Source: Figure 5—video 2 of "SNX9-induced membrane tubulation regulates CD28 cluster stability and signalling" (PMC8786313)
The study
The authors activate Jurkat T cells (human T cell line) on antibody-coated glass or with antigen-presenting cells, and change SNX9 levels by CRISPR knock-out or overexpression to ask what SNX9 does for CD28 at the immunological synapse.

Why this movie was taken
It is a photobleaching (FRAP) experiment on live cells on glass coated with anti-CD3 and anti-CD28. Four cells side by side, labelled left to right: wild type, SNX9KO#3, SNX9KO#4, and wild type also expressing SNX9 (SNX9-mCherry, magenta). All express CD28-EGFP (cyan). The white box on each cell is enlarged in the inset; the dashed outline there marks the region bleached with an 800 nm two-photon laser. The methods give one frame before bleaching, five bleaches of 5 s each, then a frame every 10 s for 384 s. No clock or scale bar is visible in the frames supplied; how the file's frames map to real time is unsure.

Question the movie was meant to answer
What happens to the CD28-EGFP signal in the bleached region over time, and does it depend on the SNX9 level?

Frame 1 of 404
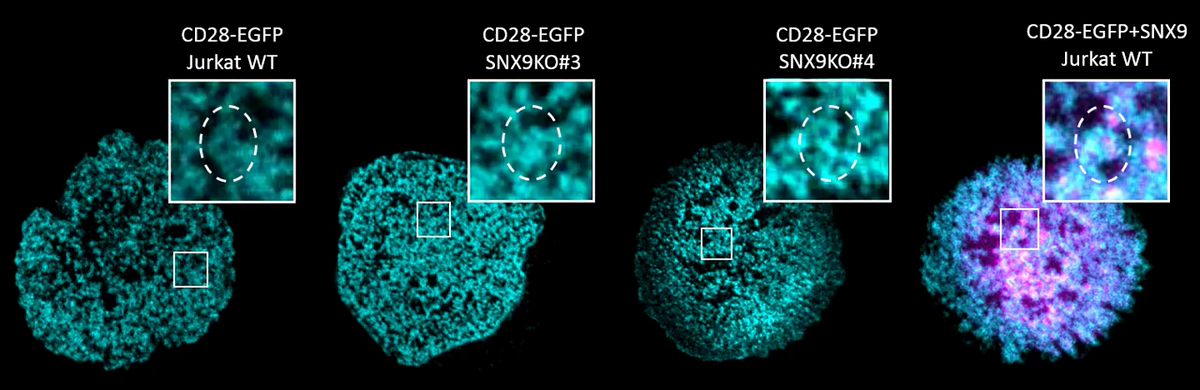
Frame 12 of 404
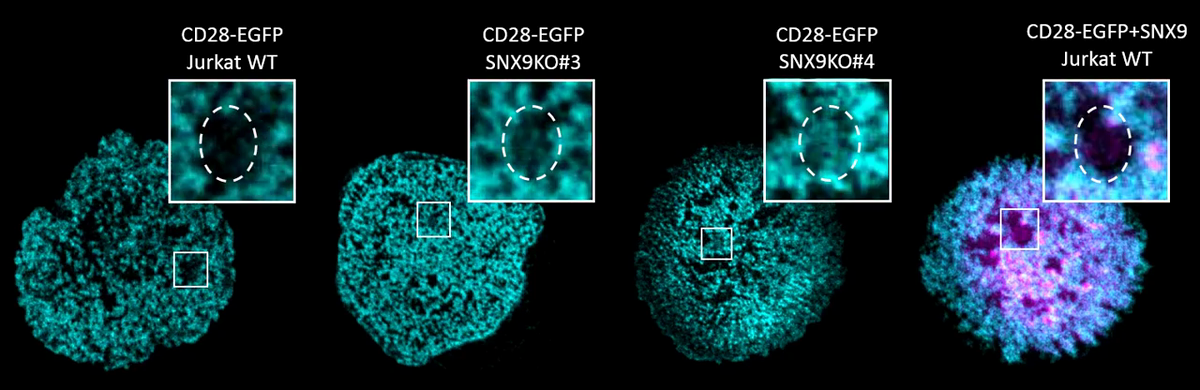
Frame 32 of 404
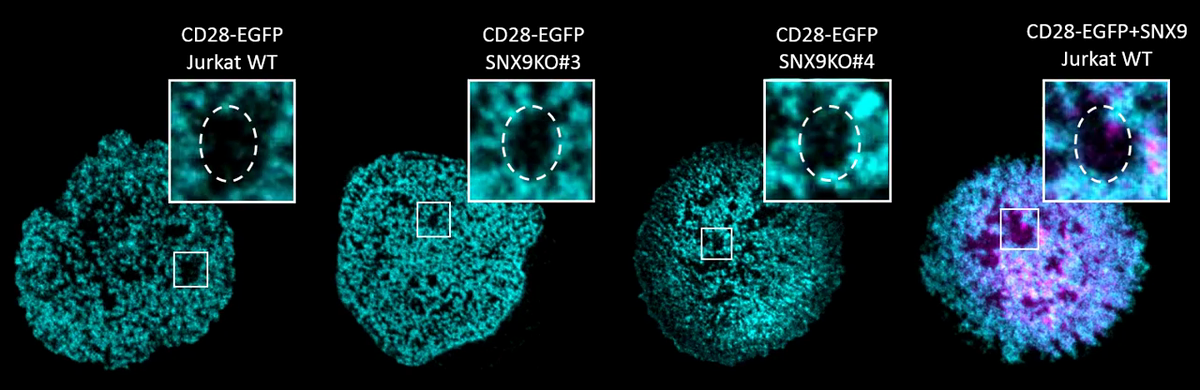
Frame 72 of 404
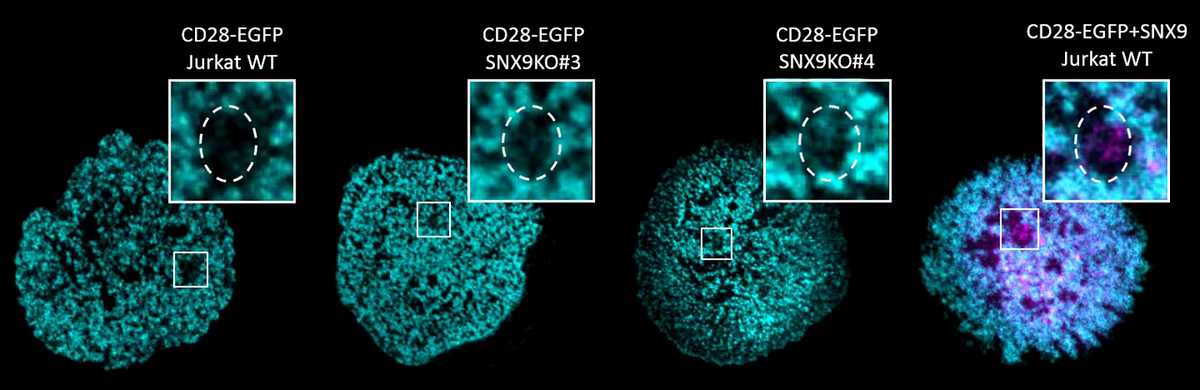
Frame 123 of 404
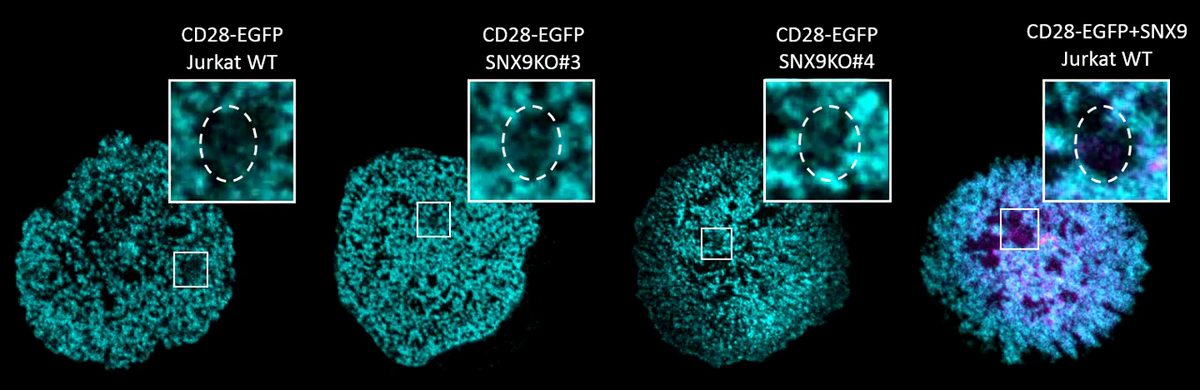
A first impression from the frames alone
SNX9 rebinds within tens of seconds to membrane whose CD28 stays dark. Seen: SNX9 is faint inside the outline at frames 23-34 apart from a rim spot. It fills the patch by frames 45-57 and is spotted at frames 68-79, while CD28-EGFP stays nearly absent. Inference: SNX9 turns over quickly from the cytosol while CD28 hardly exchanges, so if SNX9 restrains CD28 it does so as a dynamic, constantly renewed coat and not as a fixed scaffold. The bleached CD28 is probably still there but invisible. A small extra recruitment caused by the two-photon pulses remains possible.

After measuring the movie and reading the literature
SNX9 returns quickly to still-bleached CD28 patch
In the one cell that could be tested, the membrane-shaping protein SNX9 largely came back to a laser-bleached patch within about ten seconds of the probable end of bleaching, while the receptor CD28 in the same patch stayed mostly dark for over six minutes.

Only one cell and one patch can test this, and no control here for mCherry photophysics or laser response exists. Within that limit the first reader's observation holds, with changes to its timing and ending.

The movie has 40 distinct images, each held for about ten file frames. In the SNX9-overexpressing cell the two-photon laser dims both colours in the outline. SNX9-mCherry, corrected for fading elsewhere, sits at 0.57-0.60 of its starting share for three images and then steps to 0.87 and 0.99. None of 230 unbleached patches makes such a jump. In the core, without the bright rim spot, the signal above CD28-poor holes goes from 4% to 67% of its start in one image, so this is not only refilling of cytosol. CD28-EGFP in the same mask recovers 4% at that image and 10% by the end.

The dark wait is probably not a binding lag: KO#4 CD28 keeps falling during it and freely moving Lck10 stays low until about 35 s, so bleaching was probably still running. Magenta later disappears mainly because mCherry fades across the cell and the inset clips to black.

Some measurements go against a simple, complete return. The whole patch declines again (z -3.7) and ends below all 55 brightness-matched patches at images 10-15. Much of this is a moving rim spot; the core fall is within noise. A short laser-evoked response therefore stays possible.

Fast exchange is the best explanation. Red returns more to pixels that held CD28 before bleaching (15 to 42, against 12 to 26), and the match to the old CD28 pattern rises from 0.05 to 0.55 and 0.78, as in unbleached patches. A reversible mCherry dark state is the main rival: the inset match to the old SNX9 pattern rises (0.63 to 0.76), but in the main view it falls (0.70 to 0.57). It is not excluded.

The biology is largely in the source paper, which shows by photoactivation that SNX9 is 'rapidly exchanged between CD28 clusters' and that SNX9 overexpression slows CD28 recovery. I found no description or plot of SNX9 recovery in this FRAP experiment, nor SNX9 FRAP elsewhere in limited searches. What is left as new is the same-patch comparison in one cell. That SNX9 restrains CD28 as a renewed coat rather than a fixed scaffold is compatible with the data but untested, and the paper itself stresses that CD28 is exchanged among clusters.

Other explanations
1. Reversible mCherry dark state (about 13%). For: returned inset pattern matches pre-bleach SNX9 (r 0.63 to 0.76); photoswitching is a known FRAP artefact (PMC4169462, a check, GFP data). Against: in the main-view core the match to pre-bleach SNX9 falls (0.70, 0.57, 0.42), whereas unmasked old molecules should raise it. The two views disagree, so not excluded.
2. Laser-evoked recruitment (about 9%). For: rise then fall of the whole patch and of the rim spot (1.37), the shape expected of a transient response. Against: whole patch never exceeds its pre-bleach share (max 0.99); core fall is within noise.
3. Red photoproduct of bleached EGFP (about 4%). For: returns preferentially on CD28-rich pixels; conversion is known (PMC7405548, opening only). Against: should be present during bleaching, not one image later. Other cells cannot test it, red not displayed.
4. Focus, drift or codec artefact (about 2%). Against: step absent in 230 control patches, present in inset and main view.
5. Cytosolic refilling alone: contributes, but does not account for the rise above CD28-poor holes.

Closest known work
Nearest, opened: PMC8786313 (the source). Same: SNX9 and CD28 in the same cell line, rapid SNX9 exchange by photoactivation, CD28 FRAP slowed by SNX9. Left as new: only the same-patch, same-time comparison of SNX9 and CD28 recovery, in 1 cell.
PMC5481832, PMC5674896, PMC7147113 (opened by keyword only): SNX9 at endocytic sites, phosphoinositides or filopodia; no SNX9 FRAP passage found.
PMC4169462 (opened by keyword): photoswitching as a FRAP artefact; a caution, not the same result.
PMC9091223 (opening only): BAR protein (endophilin) binding kinetics on vesicles.
PMC7405548 (opening only): EGFP green-to-red conversion.
Searches in checks gave no direct SNX9 FRAP match.

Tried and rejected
Biological lag before return: bleaching probably still running during images 1-3. Later loss of SNX9 as release: mostly global mCherry fading and inset clipping, though a whole-patch decline beyond controls remains (z -3.7), largely from the rim spot. Cytosol-only refilling: fails against CD28-poor holes. Codec lag: step is complete at frame 42 and flat within the held image. Pattern matching as proof of rebinding: too noisy and inconsistent between inset and main view for SNX9, so used only as support.

